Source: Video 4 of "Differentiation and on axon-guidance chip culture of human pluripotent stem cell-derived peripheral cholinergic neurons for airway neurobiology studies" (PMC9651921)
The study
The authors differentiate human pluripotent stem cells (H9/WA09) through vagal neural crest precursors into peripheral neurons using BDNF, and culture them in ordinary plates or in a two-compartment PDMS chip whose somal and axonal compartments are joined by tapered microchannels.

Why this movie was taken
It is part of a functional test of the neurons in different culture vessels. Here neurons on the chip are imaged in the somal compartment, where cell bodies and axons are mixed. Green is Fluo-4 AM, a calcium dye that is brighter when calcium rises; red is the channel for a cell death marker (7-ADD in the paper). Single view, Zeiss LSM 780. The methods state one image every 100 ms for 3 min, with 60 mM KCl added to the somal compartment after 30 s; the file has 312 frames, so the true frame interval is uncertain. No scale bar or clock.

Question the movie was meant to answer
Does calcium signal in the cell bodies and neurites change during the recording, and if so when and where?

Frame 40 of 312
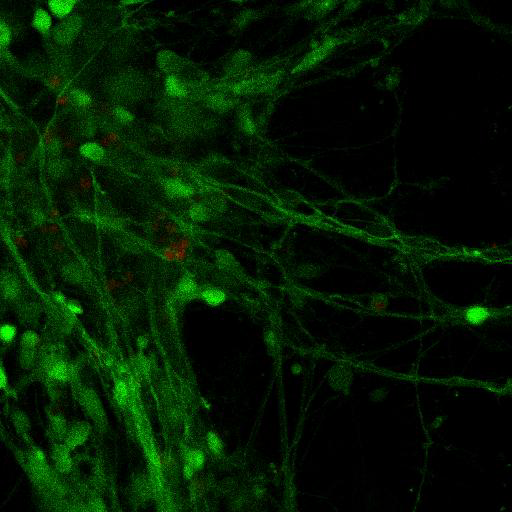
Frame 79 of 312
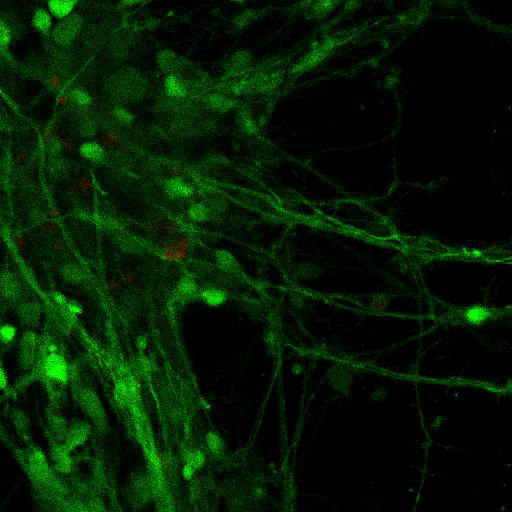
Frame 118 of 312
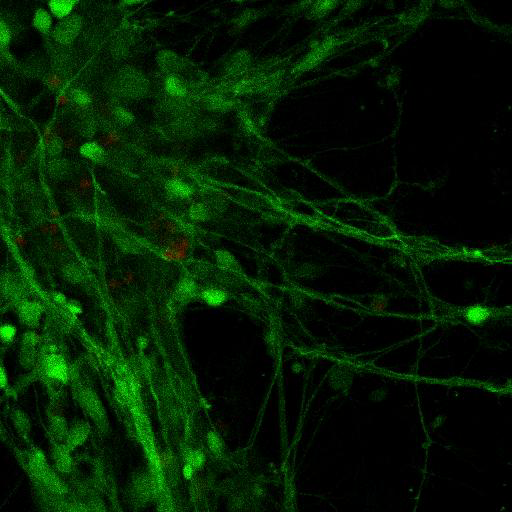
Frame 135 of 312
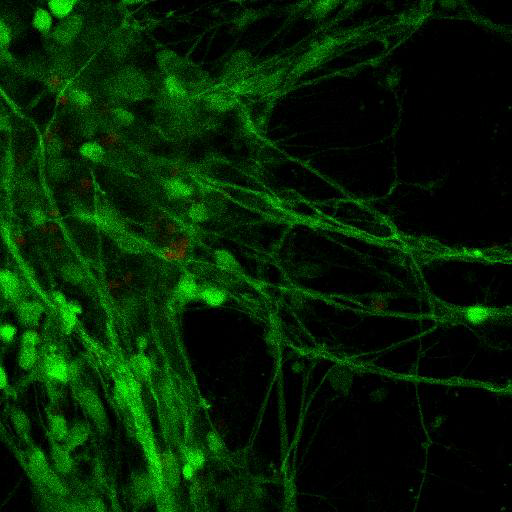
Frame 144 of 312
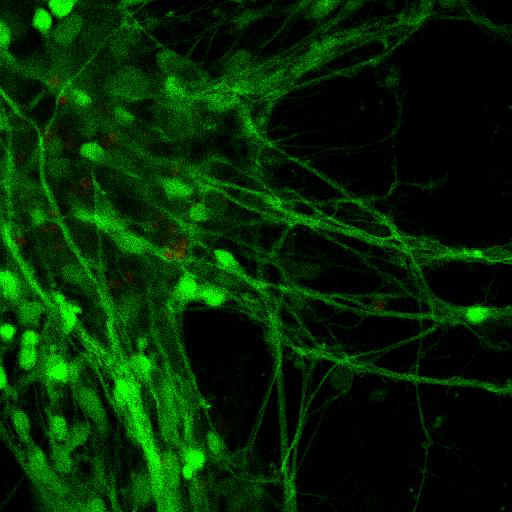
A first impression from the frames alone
Two neurons raise calcium well before the rest; the staggered order may read out their excitability. Seen: one soma brightens strongly between frames 54 and 72, a second becomes brighter by about 107, and the whole field rises only from about 124. Known: a slowly rising potassium concentration would recruit the most excitable cells first. Inference: KCl may have been added near frame 52 and reached the cells slowly, so early cells mark low thresholds and the field-wide onset marks the common threshold. This would reconcile a 3-minute file with the late onset. Spontaneous activity or cell stress is an equally open explanation.

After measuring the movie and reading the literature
Two cells brighten before potassium; not low-threshold neurons
Two neighbouring cells in a nerve culture do raise their calcium signal well before the rest of the field, but other cells also change before any proposed potassium addition and the clearer of the two does not react when the field responds, so the order is more likely ongoing activity than a ranking of excitability.

The deciding tests cannot be run here: there is no unstimulated recording, no timestamp, no channel blocker and no cell marker. What follows on cause is inference.

Seen: one squarish soma and its process brighten by half between frames 61 and 69, and a second soma 66 px away nearly doubles between 97 and 107. Both steps exceed 30 times the noise, are local, and are not due to drift or the small focus-like jump at frames 80-82. The rest of the field rises from about frame 124. The observation stands.

The threshold reading is not supported. It supposes potassium arriving from about frame 52. With the field's common creep removed, 4 of 130 spots step up by more than a quarter before the field response, and one of these does so at frame 14. Counting steps of either sign, there are 5 in the 41 frames up to 52 and 5 in the 58 frames after. Two of 101 spots in Video 3 also step before its response. When the field responds, onset is tight (5-95%: frames 129-145) with no linear gradient, unlike a long recruitment series. The second soma gains nothing at that moment and later returns to its starting level while axons stay bright.

Evidence the other way: at a looser threshold up-steps are more frequent after 52 (7 in 58 frames v 2 in 41). The paper's Fig. 4L marks KCl near 129, which would put both somata before it, but in Fig. 4J, L and N the arrows all trail the visible rise by some 5-7 units, so they cannot date the addition. A dye or calcium ceiling could hide a response in the second soma, and the first is partly saturated. I therefore leave the threshold reading about 15%.

The best account is ongoing activity of a few cells in the dense left patch (about 75%). The authors report spontaneous, though limited, firing by MEA, and human vagal-crest enteric cultures show spontaneous calcium oscillations (PMC13385724). Cell damage is less likely because the red signal only mirrors green.

A distinct, potassium-insensitive cell type would be the most novel reading. The counts are poor support: 2 of 4 stepping spots here respond weakly or not, against 13 of 126 others (p 0.065; 0.035 to 0.23 at other thresholds), and both stepping spots in Video 3 respond. The source paper does not report these cells; its supplementary images could not be displayed. The event is real, its cause probably ordinary, and interest is low.

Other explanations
1) Slow KCl arrival from near frame 52 recruiting the most excitable cells first (about 15%). For: arrows do not fix the addition time; up-steps at the 0.2 threshold are more frequent after 52; reservoir addition could delay. Against: step rate at 0.25 unchanged across 52; cells already changing at frames 14-47; field onset tight (129-145); S2 gains nothing when the rest responds. A dye or calcium ceiling in S2, or channel inactivation, could explain the last point.
2) Local stress or early cell damage (about 8%). For: plateau, then fall to or below start. Against: red only mirrors green and no blebbing was seen; late dye uptake after the file is untestable.
3) Focus or motion (about 1%): checks.
Sub-questions, not exclusive: spread from S1 to S2 (one pair, intervening cells not seen lighting in order) and a non-neuronal identity are both untested.

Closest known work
Nearest, PMC13385724 (opened, selected passages): iPSC-derived enteric neurons from vagal neural crest, Fluo-4, with spontaneous calcium oscillations at all stages and glia present. Same: unstimulated calcium activity in a human crest-derived culture. Differs: enteric lineage, perfused, 2 Hz. Left as new: only slow held steps, one of which gains nothing at KCl, in an airway-type culture; n is 2 cells here plus one marginal cell in Video 3.
PMC12839610 (opened, selected passages): in hippocampal cells a GABAergic minority leads the response to KCl; same idea of early responders, but after a known stimulus, in central neurons, with leads of seconds to tens of seconds.
Abstract openings only: PMC5671755, spontaneous transients in most human midbrain stem-cell progeny; PMC12876838, endogenous calcium activity in migrating enteric crest cells; PMC7711227, limits of KCl depolarisation.

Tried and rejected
Drift, focus, duplicates and spill-over as the cause of the steps. A linear front of KCl. 'Early cells ignore KCl' as a general rule: Fisher p 0.23, 0.065, 0.035, 0.22 over four thresholds in the main movie, and p 0.54-1 in Video 3. 'Pre-rise predicts KCl response' over all spots: rho -0.15, p 0.08 main; -0.21, p 0.04 Video 3, confounded by creep and decaying bright cells. Using Fig. 4L's arrow as proof of addition time: withdrawn, because all three arrows trail the rise. My earlier count without creep removal (8 of 130 and 3 of 101 spots) included dim neurite spots and is replaced by a check.

